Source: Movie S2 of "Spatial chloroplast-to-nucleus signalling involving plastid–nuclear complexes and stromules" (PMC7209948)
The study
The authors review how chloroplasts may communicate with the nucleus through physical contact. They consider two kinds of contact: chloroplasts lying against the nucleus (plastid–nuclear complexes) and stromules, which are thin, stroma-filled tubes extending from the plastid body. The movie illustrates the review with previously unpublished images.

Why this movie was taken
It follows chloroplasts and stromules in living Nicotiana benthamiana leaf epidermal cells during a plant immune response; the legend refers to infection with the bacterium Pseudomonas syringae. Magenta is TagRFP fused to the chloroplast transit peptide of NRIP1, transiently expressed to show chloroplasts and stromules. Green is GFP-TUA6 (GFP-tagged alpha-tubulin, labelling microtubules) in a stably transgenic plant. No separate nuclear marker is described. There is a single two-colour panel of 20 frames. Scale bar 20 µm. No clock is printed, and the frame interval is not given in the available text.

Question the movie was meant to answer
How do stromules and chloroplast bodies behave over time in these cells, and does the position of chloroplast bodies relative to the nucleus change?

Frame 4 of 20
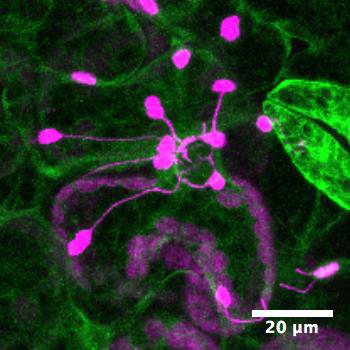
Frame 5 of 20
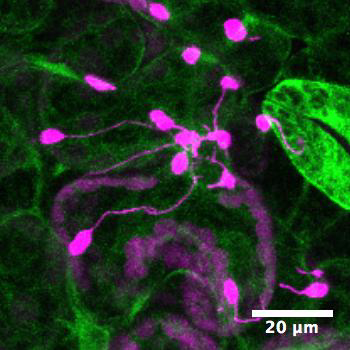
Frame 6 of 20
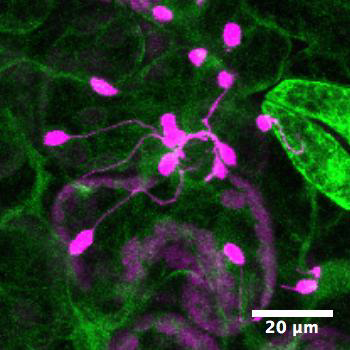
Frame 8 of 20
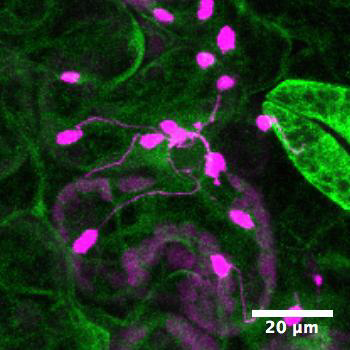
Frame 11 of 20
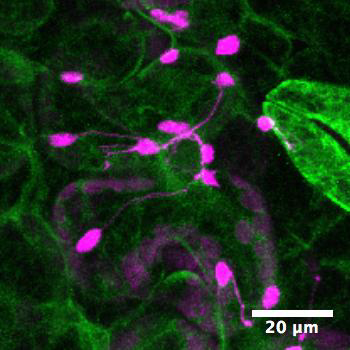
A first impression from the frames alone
The apparent break in one stromule moves from its cluster end to its body end, so its owner is ambiguous. Seen: in frame 6 the tube meets the perinuclear arc at a small node. In frame 7 it ends in a bulb with a narrow gap before the arc, so it looks owned by the outlying body. In frame 9 it runs into the arc again, through a thicker segment. In frame 10 it stays joined to the cluster but ends in a bulb beside the outlying body, apparently unattached. By frame 11 it reaches the body again. Established: stromules from different plastids can touch, and stromal exchange between plastids is generally not supported by other work. Inference: the tube may thin below detection at one end and then the other, or two stromules from different plastids may meet end to end, or a tube may be severed and rejoined. The last would be unusual. Earlier notes treated the tube as simply belonging to the upper body.

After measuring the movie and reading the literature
Apparent breaks at both ends of a stromule
In one plant cell, a thin tube between an outlying chloroplast and a cluster around the probable nucleus looks broken near the cluster in one frame and near the chloroplast about 15 minutes later; only the second gap is clear, and nothing shows that the tube was cut and rejoined.

First, what could not be tested. Who owns this tube, and whether it was ever cut, needs z-slices, an envelope marker or photoconversion, none of which exist for this movie. The other movie is a rotating view without time. All that follows concerns 1 tube in 1 cell.

Stromules are thin, stroma-filled tubes that grow from chloroplasts and crowd near the nucleus. The first reader saw one tube broken near the cluster in frame 7 and near its chloroplast in frame 10. Of these two breaks, one is resolved.

In frame 7 the signal dips to 46-69 over about 1 µm. When I added artificial threads to this gap, the fit did not recover them, so the frame cannot tell a break from a thin link. In frame 8, two bulbs at the same end have signal of 51-63 between them, against background 9.

In frame 10 about 1.5 µm separates a bulb from the chloroplast. The fit gives 16 +/- 7, close to local background of 14-20, and recovered added threads of 10 to 50 levels. A link as bright as the tube is absent in this projection. The chloroplast is then at its narrowest, 115 pixels against 158 in frame 8 and 148 in frame 11, and has shifted. The bulb lies where the body was in frame 8 and its dim edge in frame 9. I infer, without proof, that the body tilted or partly left the imaged depth and hid its neck. By frame 11 the tube reaches it again.

Some results go against this. Two other long tubes showed no clear body-end gap in frames 1-12 by eye, so dropout there is not shown to be routine. A coarse brightness ratio did not single out frame 10. Bright prongs beside a dimmer outer tube in frames 9, 13 and 15 favour two stromules meeting. Figure 2 times imply 5 minutes per frame, long enough for a tube to be replaced.

I put hidden continuity at 50%, two touching stromules at 35%, replacement at 10%, and cutting and rejoining at 4%. The ambiguity of ownership is fair; a cut has no positive support. The passages read in the source paper do not mention it. The nearest paper opened, PMC4719081, already explains that apparent stromule connections need two-colour stroma to interpret. What is left is one example, useful as a caution.

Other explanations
1. Two stromules, one from the outlying body and one from the cluster, meet or overlap end to end. About 35%. FOR: two bulbs at frame 8; bright short prongs adjoining a dimmer tube at frames 9, 13 and 15; other free tips at the cluster. AGAINST: one stroma colour cannot separate owners; a single tube varies in thickness. By itself it needs a free tip from the cluster reaching the body at frame 10.
2. Retraction and new growth between frames, about 5 minutes apart by Figure 2 times. About 10%. FOR: large shape changes each frame. AGAINST: similar path in frames 9-11.
3. Severed and rejoined. About 4%. FOR: clean gap at frame 10. AGAINST: the gap coincides with body narrowing; return 5 minutes later needs no membrane fusion; no stroma mixing was tested.
4. Drift, repeated frames or noise. About 1%. AGAINST: drift at most 0.7 px, gap 6 px, injected threads recovered at frame 10. Bleaching and compression may hide only a much fainter thread.

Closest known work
Nearest opened: PMC4719081 (passages). It reviews the dispute on plastids joined by stromules. Photoconvertible stroma was used to test exchange, and fusion of normal independent plastids had not been observed. Same ambiguity; it has two colours, this movie has one.
PMC3530832 (passages): stromules branch, retract, sometimes release vesicles from the tip and can look beaded; strong impression of connection without marker exchange.
PMC5815851 (passages): same kind of NRIP1 and GFP-TUA6 imaging; my word search found no sever-and-rejoin report.
PMC10726010 (passages): stromule retracts when its ER contact breaks; the break is not within a tube.
PMC5498514 (passages): stromules near nuclei; cites Gunning 2005, whose title lists bridging and tip-shedding (not read).
PMC12608775 (passages): general review, nothing on this event.
Left as new: only one time-lapse example, in one immune-challenged cell, of gap position changing ends. No new mechanism.

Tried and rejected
Frame 7 thread fit: failed its injection test, so not used. Frame 1 gap fit: unstable, called unresolved. Frame 9 straight-line fit: cut across a curved tube, discarded. Body-attachment threshold on two other chloroplasts: lower-left tracking failed after frame 12, not used. Body-end and cluster-end ratios over 18 frames: no tube found in frame 4, and the frame 8 cluster seed landed off the tube (value -0.07), so that value is not evidence of a gap; the remaining ratios did not single out frame 10. Drift and duplicate frames rejected as causes.

